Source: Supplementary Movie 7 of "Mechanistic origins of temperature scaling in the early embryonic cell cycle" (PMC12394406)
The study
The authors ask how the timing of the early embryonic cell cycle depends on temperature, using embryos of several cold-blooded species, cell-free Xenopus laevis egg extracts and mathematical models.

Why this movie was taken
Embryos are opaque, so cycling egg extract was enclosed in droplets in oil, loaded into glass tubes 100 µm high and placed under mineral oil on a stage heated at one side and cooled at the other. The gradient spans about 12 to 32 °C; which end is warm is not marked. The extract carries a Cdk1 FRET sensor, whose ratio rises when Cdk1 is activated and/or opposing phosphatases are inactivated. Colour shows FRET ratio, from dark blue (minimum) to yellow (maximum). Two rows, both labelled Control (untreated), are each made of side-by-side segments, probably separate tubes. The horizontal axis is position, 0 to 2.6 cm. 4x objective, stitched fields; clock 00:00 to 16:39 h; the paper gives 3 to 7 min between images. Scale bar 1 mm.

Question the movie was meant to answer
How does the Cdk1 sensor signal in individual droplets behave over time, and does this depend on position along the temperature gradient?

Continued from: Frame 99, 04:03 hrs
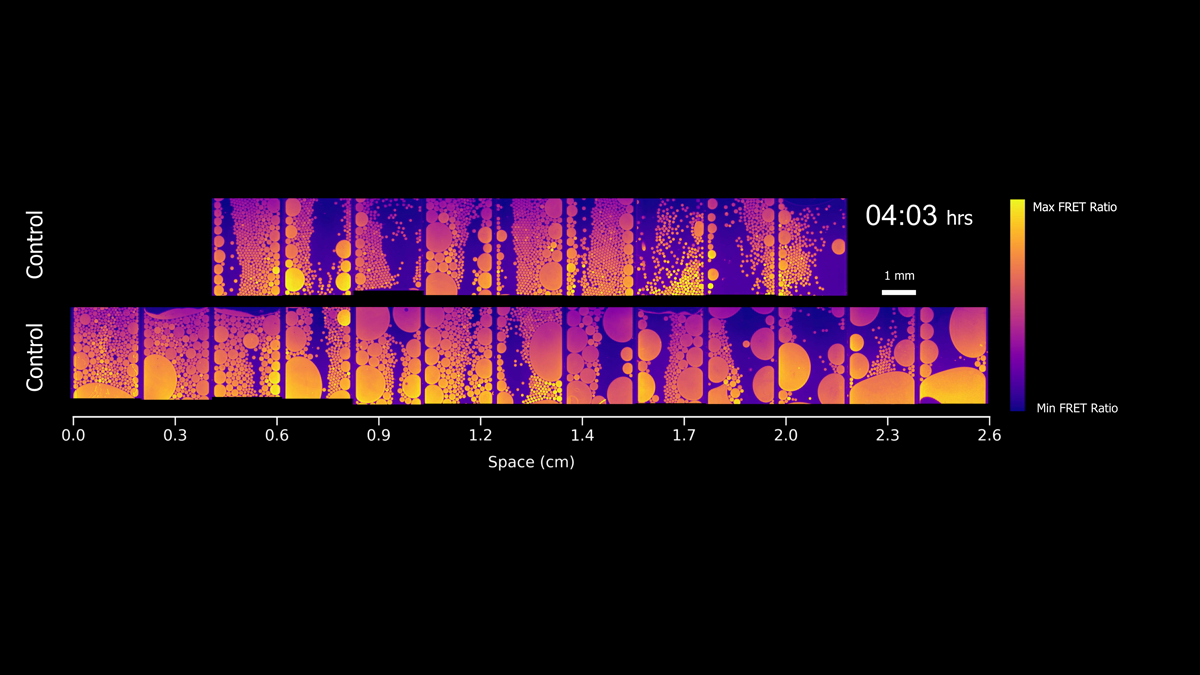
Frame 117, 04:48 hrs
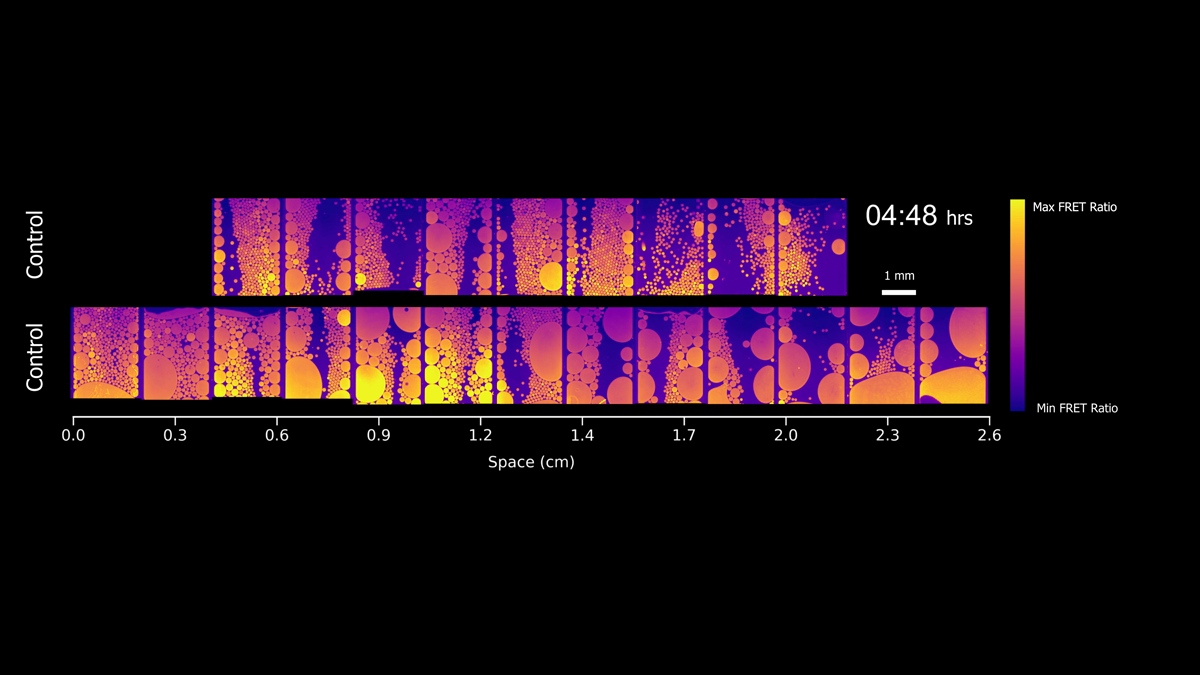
The Cdk1 clocks at the centre fire again while the previous round is still exiting further out. In the lower row, most large droplets at 0.8–1.2 cm near maximum by 04:42–04:48, about 85–90 min after the last peak, so the slowing continues. One near 1.0 cm peaks about 27 min earlier than a similar neighbour near 0.88 cm, against about 18 min in the previous round.

The large droplet at 0.2–0.3 cm exits by 04:33, side facing the middle first. This mirrors the one near 1.35 cm, strengthening the case that temperature imposes phase on both flanks. At 0.4–0.6 cm, activation crosses to the outer edge, where larger droplets dim by 04:48 while small neighbours stay high, again linking small size with later exit.

Upper-row droplets at 0.6 cm peak near 04:30, probably 100 min after their last activation. A large droplet near 2.05 cm falls by 04:27, so slow clocks there still exit, whereas those at 2.4–2.6 cm barely change. The persistent droplet near 0.8 cm remains high, supporting arrest.

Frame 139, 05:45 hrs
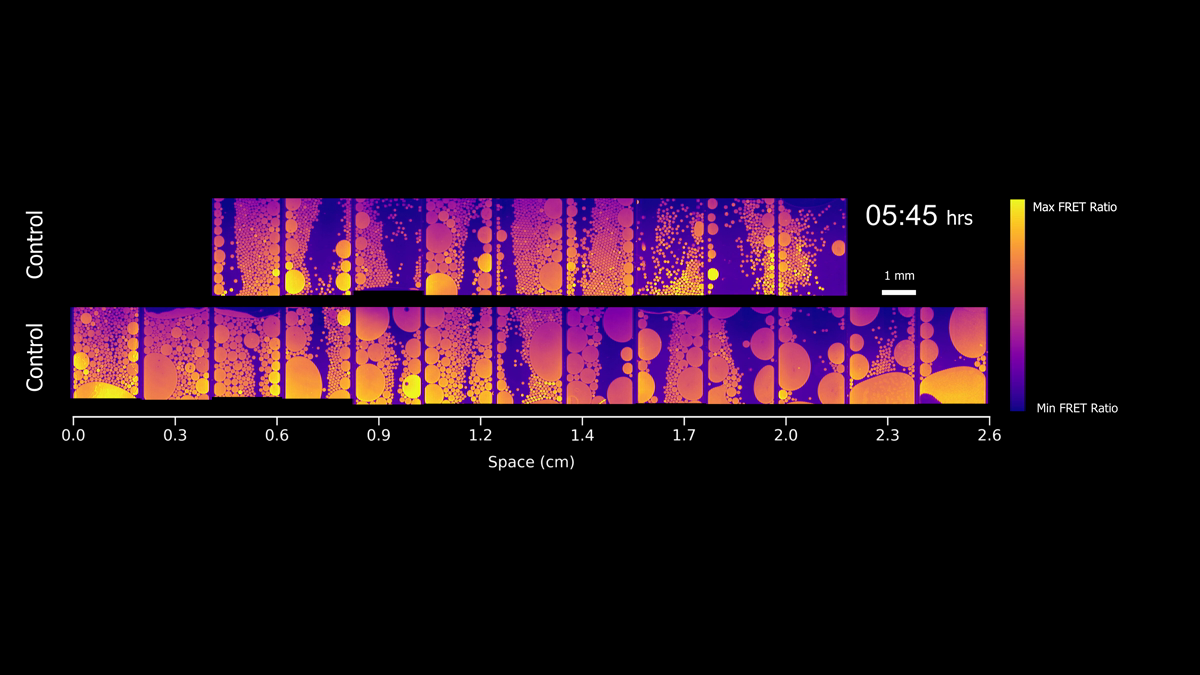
The Cdk1 clocks away from the centre keep losing time. In the lower row, most droplets at 0.8–1.2 cm exit by 05:33, and one near 1.0 cm is near maximum again at 05:45–05:51, almost 90 min after its last peak. The large droplet near 1.35 cm is half-exited near 05:27, about 96 min after its last half-exit, against 84 min before. Near 1.6 cm, activation returns at 05:45, some 105 min after 04:00.

That large 1.35 cm droplet no longer fires almost at once. Cdk1 now switches on at its scale-facing end by 05:00 and reaches the far end about 10 min later, with the rim and middle-facing side a few minutes ahead of the interior; exit follows in the same order. An imposed phase gradient along the temperature axis alone, which I had favoured, does not explain a start at one end. Probably activation has begun to spread by diffusion-coupled Cdk1 feedback from an early site, though faster than a mature trigger wave. The 0.65 cm droplet peaks near 05:15 and also exits from its middle-facing side.

Small droplets near 1.4 cm, in both rows, again stay high after larger neighbours exit. Those beyond 2.4 cm barely change.

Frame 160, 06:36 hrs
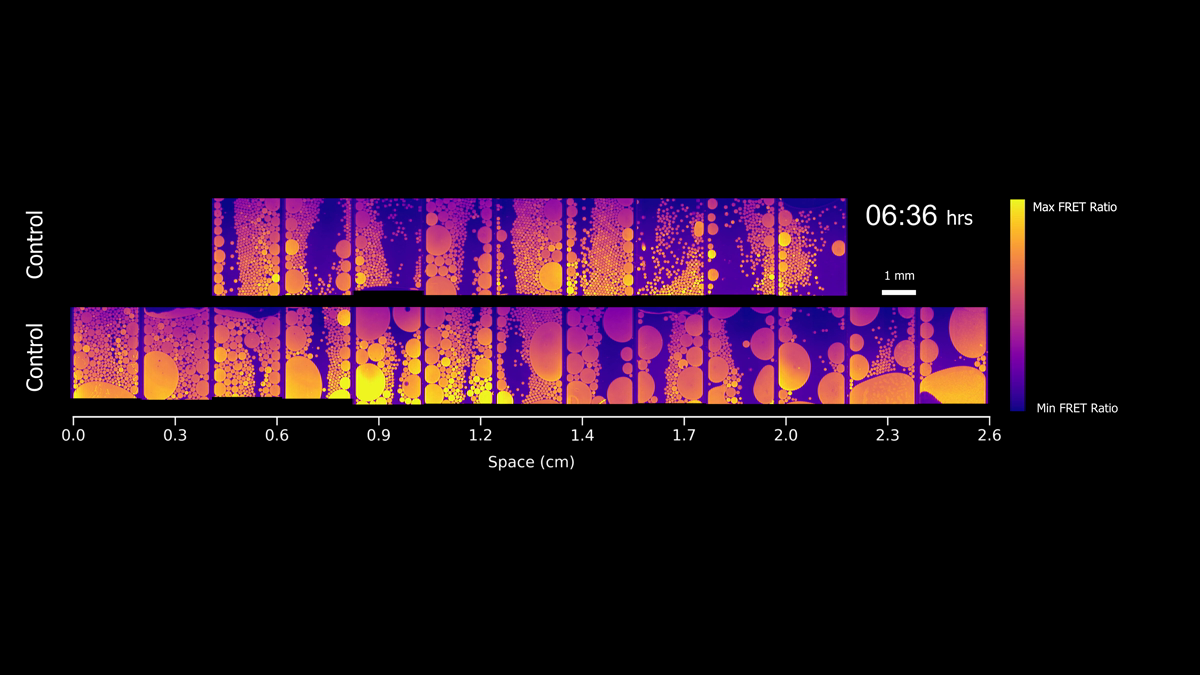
The Cdk1 clocks in the middle start another round, later and less together than before. In the lower row, the 1.05–1.2 cm tube begins switching on in scattered small droplets around 06:00. Larger droplets there reach near maximum by 06:18–06:30, roughly 95–100 min after their last peak, against about 85 before. Falling energy supply is a plausible cause.

Neighbours also drift apart. The droplet near 1.0 cm peaks about 05:51 and exits by about 06:09, whereas the one near 0.88 cm nears maximum only at 06:36; their lag, about 27 min in the previous round, is now about 45. Differing periods in sealed cytoplasms would do this, and a shared temperature-driven wave alone would not.

Further out, the large droplet at 0.2–0.3 cm rises again by 06:18–06:36, while that near 0 cm exits, its middle-facing side first. Droplets near 1.6 cm exit by 06:09. The droplet near 0.8 cm stays high, and those beyond 2.4 cm barely change.

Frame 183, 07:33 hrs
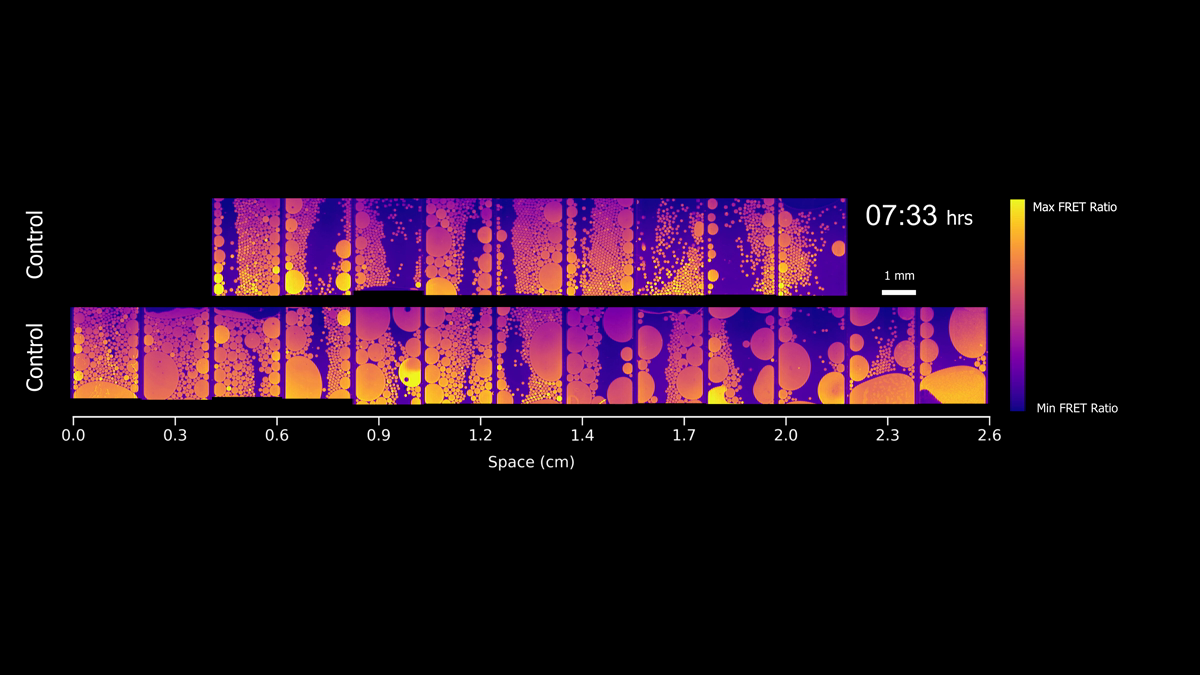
Cdk1 activation now crosses large cytoplasms as a visible front. In the large lower-row droplet near 1.35 cm, Cdk1 switches on at the scale-facing end, as it did near 05:00; the front is about halfway by 06:45 and has covered most of the droplet by 06:57, roughly 85 µm/min, slower than in the previous round. That is nearing the 60 µm/min of mitotic trigger waves in continuous extract (PMC11237086), where early near-synchronous mitoses also give way to ordered waves. Coupling by diffusion within one cytoplasm therefore probably now matters more than imposed phase. Separate upper-row droplets near 1.2 cm also fire nearest the scale first, from about 07:00 to 07:27, but at 02:12–02:36 the middle one led, so no fixed cross-tube order links them.

The outward round also continues: droplets near 1.55–1.75 cm rise around 07:15–07:24, and one near 1.83 cm by 07:33. The 1.35 cm droplet is half-exited near 07:03–07:06, about 100 min after its last half-exit. The droplet near 1.0 cm peaks at 07:33, over 100 min after its last peak, against nearly 90 before, so neighbouring clocks slow unequally. The largest droplets beyond 2.4 cm barely change.

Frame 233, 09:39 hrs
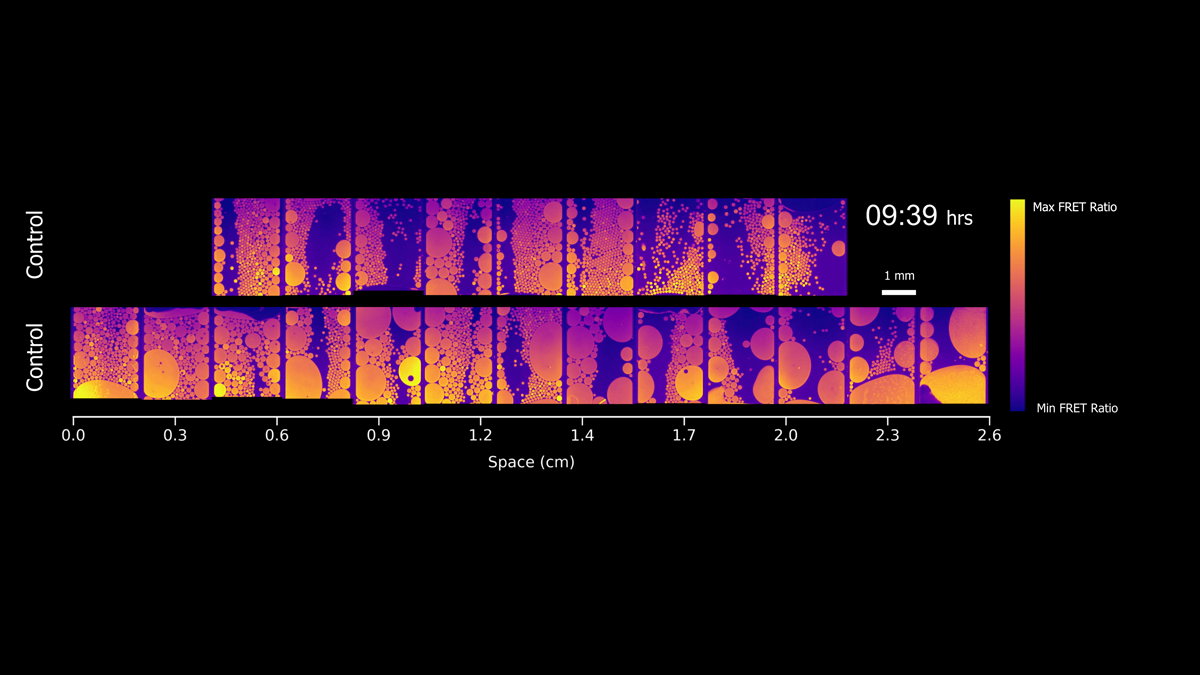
The Cdk1 clocks still cycle but slow further in the central tubes. In the lower row, the droplet near 1.0 cm peaks at 07:33 and again near 09:33, about 120 min apart. Its neighbour near 0.88 cm peaks near 08:48, so their lag has grown past an hour and they are close to antiphase. Falling energy supply could stretch each cycle, for instance by slowing cyclin synthesis. The large 1.35 cm droplet slows less: its front is halfway across near 08:22, about 95 min after the last, and activity is gone by 08:57. The front now moves at about 60 µm/min, the speed of mitotic trigger waves in continuous extract.

The outward round persists, with peaks near 1.42 cm at 08:57, 1.53 cm at 09:18 and 1.72 cm at 09:39. The 0–0.2 cm tube's large droplet and the 0.65 cm one are high around 09:00–09:18.

Near 1.53 cm in the upper row, two stacked droplets brighten in one order at 07:54–08:15, but from 09:18 the other leads, more weakly, so individual clocks set the order between sealed droplets. The never-cycling droplet near 0.8 cm fades gradually over hours, unlike the minutes-long exits around it, perhaps as its kinase activity runs down. Droplets beyond 2.4 cm barely change.

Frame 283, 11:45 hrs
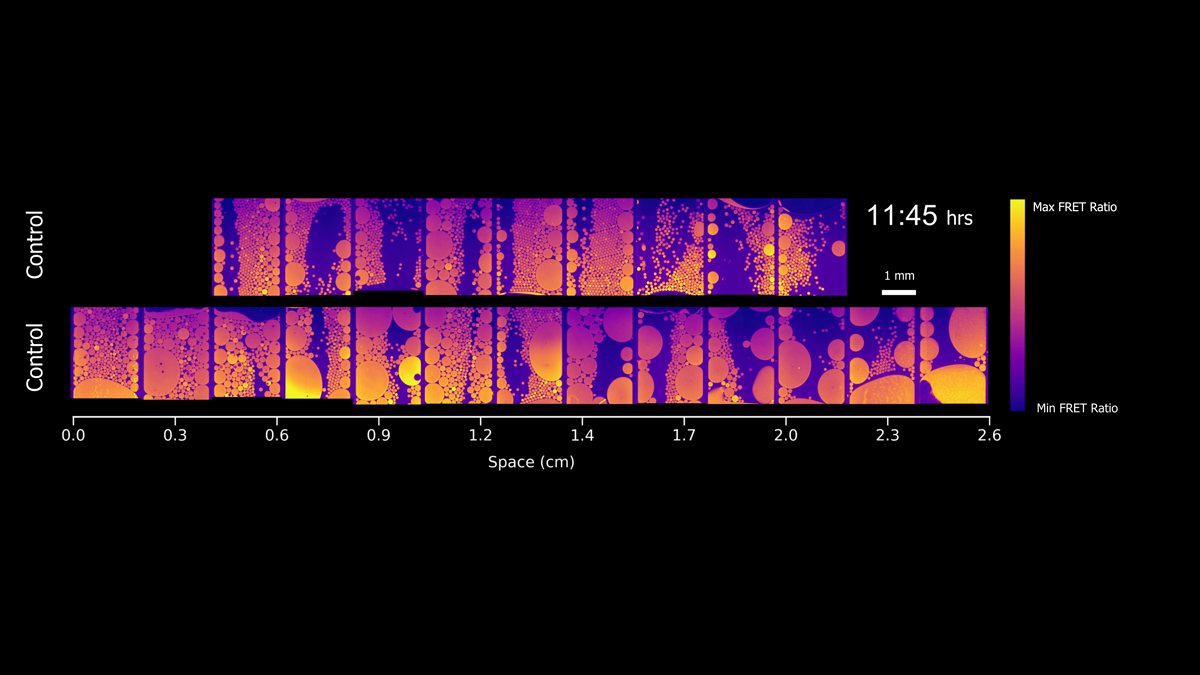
The Cdk1 clocks keep cycling into the twelfth hour, but sealed neighbours have drifted far out of step. In the lower row, the droplet near 1.0 cm peaks near 09:33 and again near 11:50, close to 140 min apart against 120 before, so it keeps slowing. Its neighbour near 0.88 cm peaks around 11:30, about 160 min after its last peak. Differing energy reserves or partitioned contents could explain such unequal slowing.

In the large 1.35 cm droplet, Cdk1 fronts are halfway across near 10:01 and 11:35, about 99 and 94 min apart, so this cytoplasm holds a steady pace. The fronts travel at about 60 µm/min and start within the scale-facing half rather than at the edge; in the second round activation opens out from a spot inside the droplet. Such a focus would be a local pacemaker, the fastest region recruiting the rest by diffusion-coupled feedback. Separate upper-row droplets near 1.2 cm fire middle first at 10:21–10:33, then the scale-facing one at 11:03, as independent clocks would.

The 0.2–0.3 cm droplet exits by 10:00 without clearly returning, and the non-cycling droplet near 0.8 cm has faded further. Those beyond 2.4 cm barely change.

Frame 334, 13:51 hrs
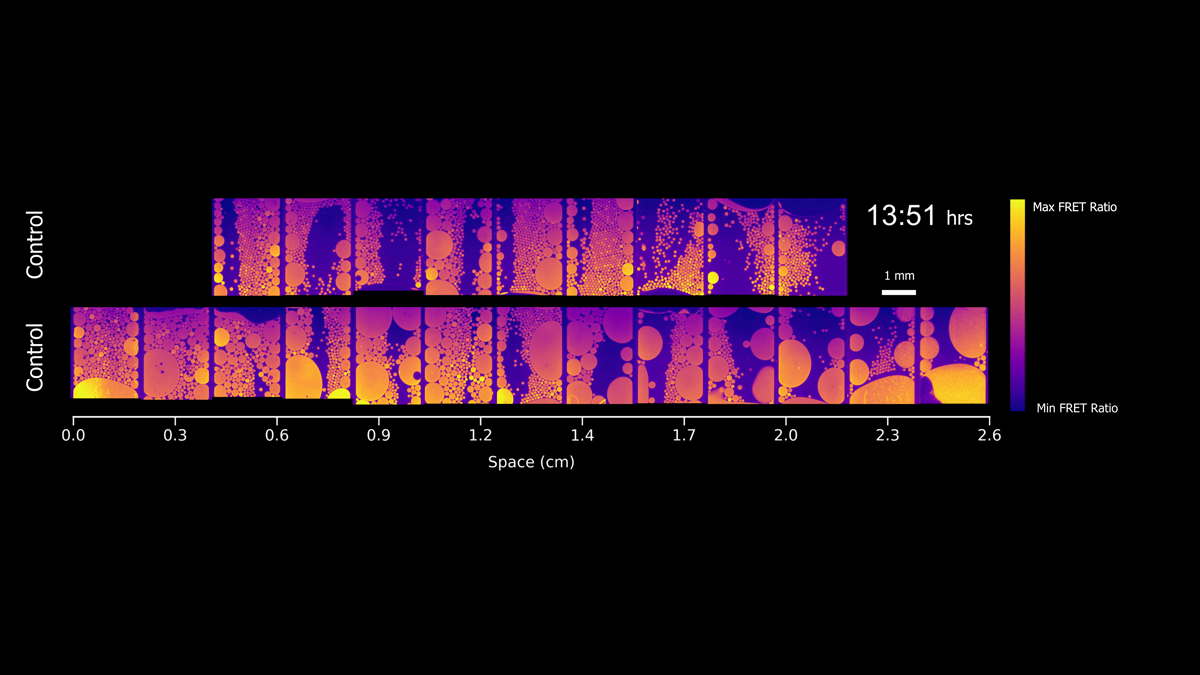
The Cdk1 clocks still run in the fourteenth hour, but neighbours at similar temperature now keep almost unrelated time. Three stacked upper-row droplets near 1.53 cm peak one by one, the scale-facing one at 12:03, the farthest at 13:09 and the middle one by 13:45–13:51. That order follows no fixed cross-tube direction, as independent clocks drifting apart would predict.

In the large lower-row 1.35 cm droplet, a Cdk1 front is halfway across again near 13:11, about 96 min after the last, spreading from the same interior spot at 50–60 µm/min. Activity has exited by 13:51. Its pace therefore holds, while its swing is about a fifth smaller than at its strongest, perhaps because energy or cyclin synthesis is failing. The persistent focus supports a lasting pacemaker within that cytoplasm. The droplet near 1.0 cm, by contrast, shows no clear new peak.

The 0.2–0.3 cm droplet does rise again, around 13:09–13:30, so it had slowed rather than stopped. Near 2.05 cm a large droplet also fires, around 13:51, nearly 4 h after its last pulse, while those beyond 2.4 cm barely change. One droplet near 1.63 cm peaks at 12:48, then abruptly loses area by 13:09, suggesting that it broke up or shifted.

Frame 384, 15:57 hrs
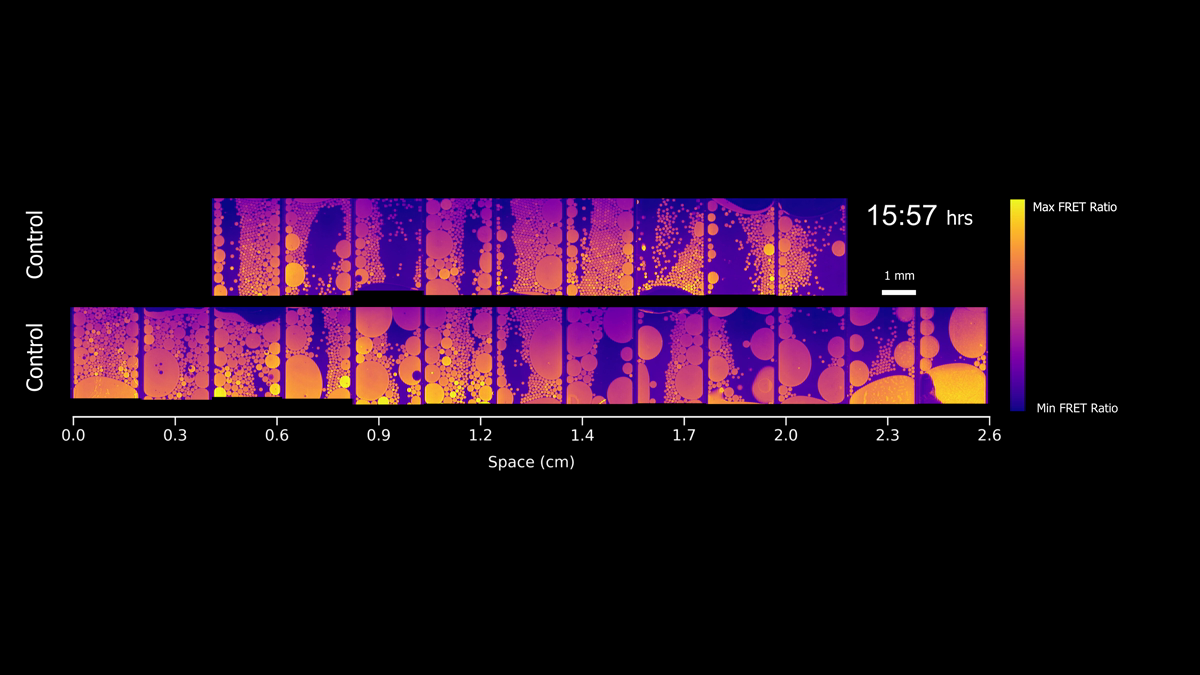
The Cdk1 clocks still fire in the sixteenth hour, but more slowly in most droplets. In the large lower-row 1.35 cm droplet, Cdk1 activity begins within the scale-facing half near 14:50, is about halfway across at 14:58, nears the far end by 15:15 and has faded by 15:36. That is about 107 min after its last half-crossing, against 96 before, so even this steady clock has lengthened slightly. The front keeps its speed of about 60 µm/min, so spread within one cytoplasm is holding up better than the pace of the clocks. Dwindling energy or cyclin synthesis probably contributes to the slowing.

The lower-row droplet near 1.0 cm is near maximum again around 14:12–14:33, about 150 min after its last peak, so it had slowed rather than stopped. It now overlaps with its slower neighbour near 0.88 cm, which peaks about 14:40, some 190 min after its last. Meeting again after near antiphase means the faster clock has gained about one full cycle, which fits unequal independent periods rather than synchronisation.

Temperature still leaves a trace: scale-facing lower-row droplets peak near 1.42 cm at 14:12, 1.53 cm at 14:54 and 1.72 cm around 15:15–15:27, the last leaving its middle-facing side first. Droplets beyond 2.4 cm barely change.

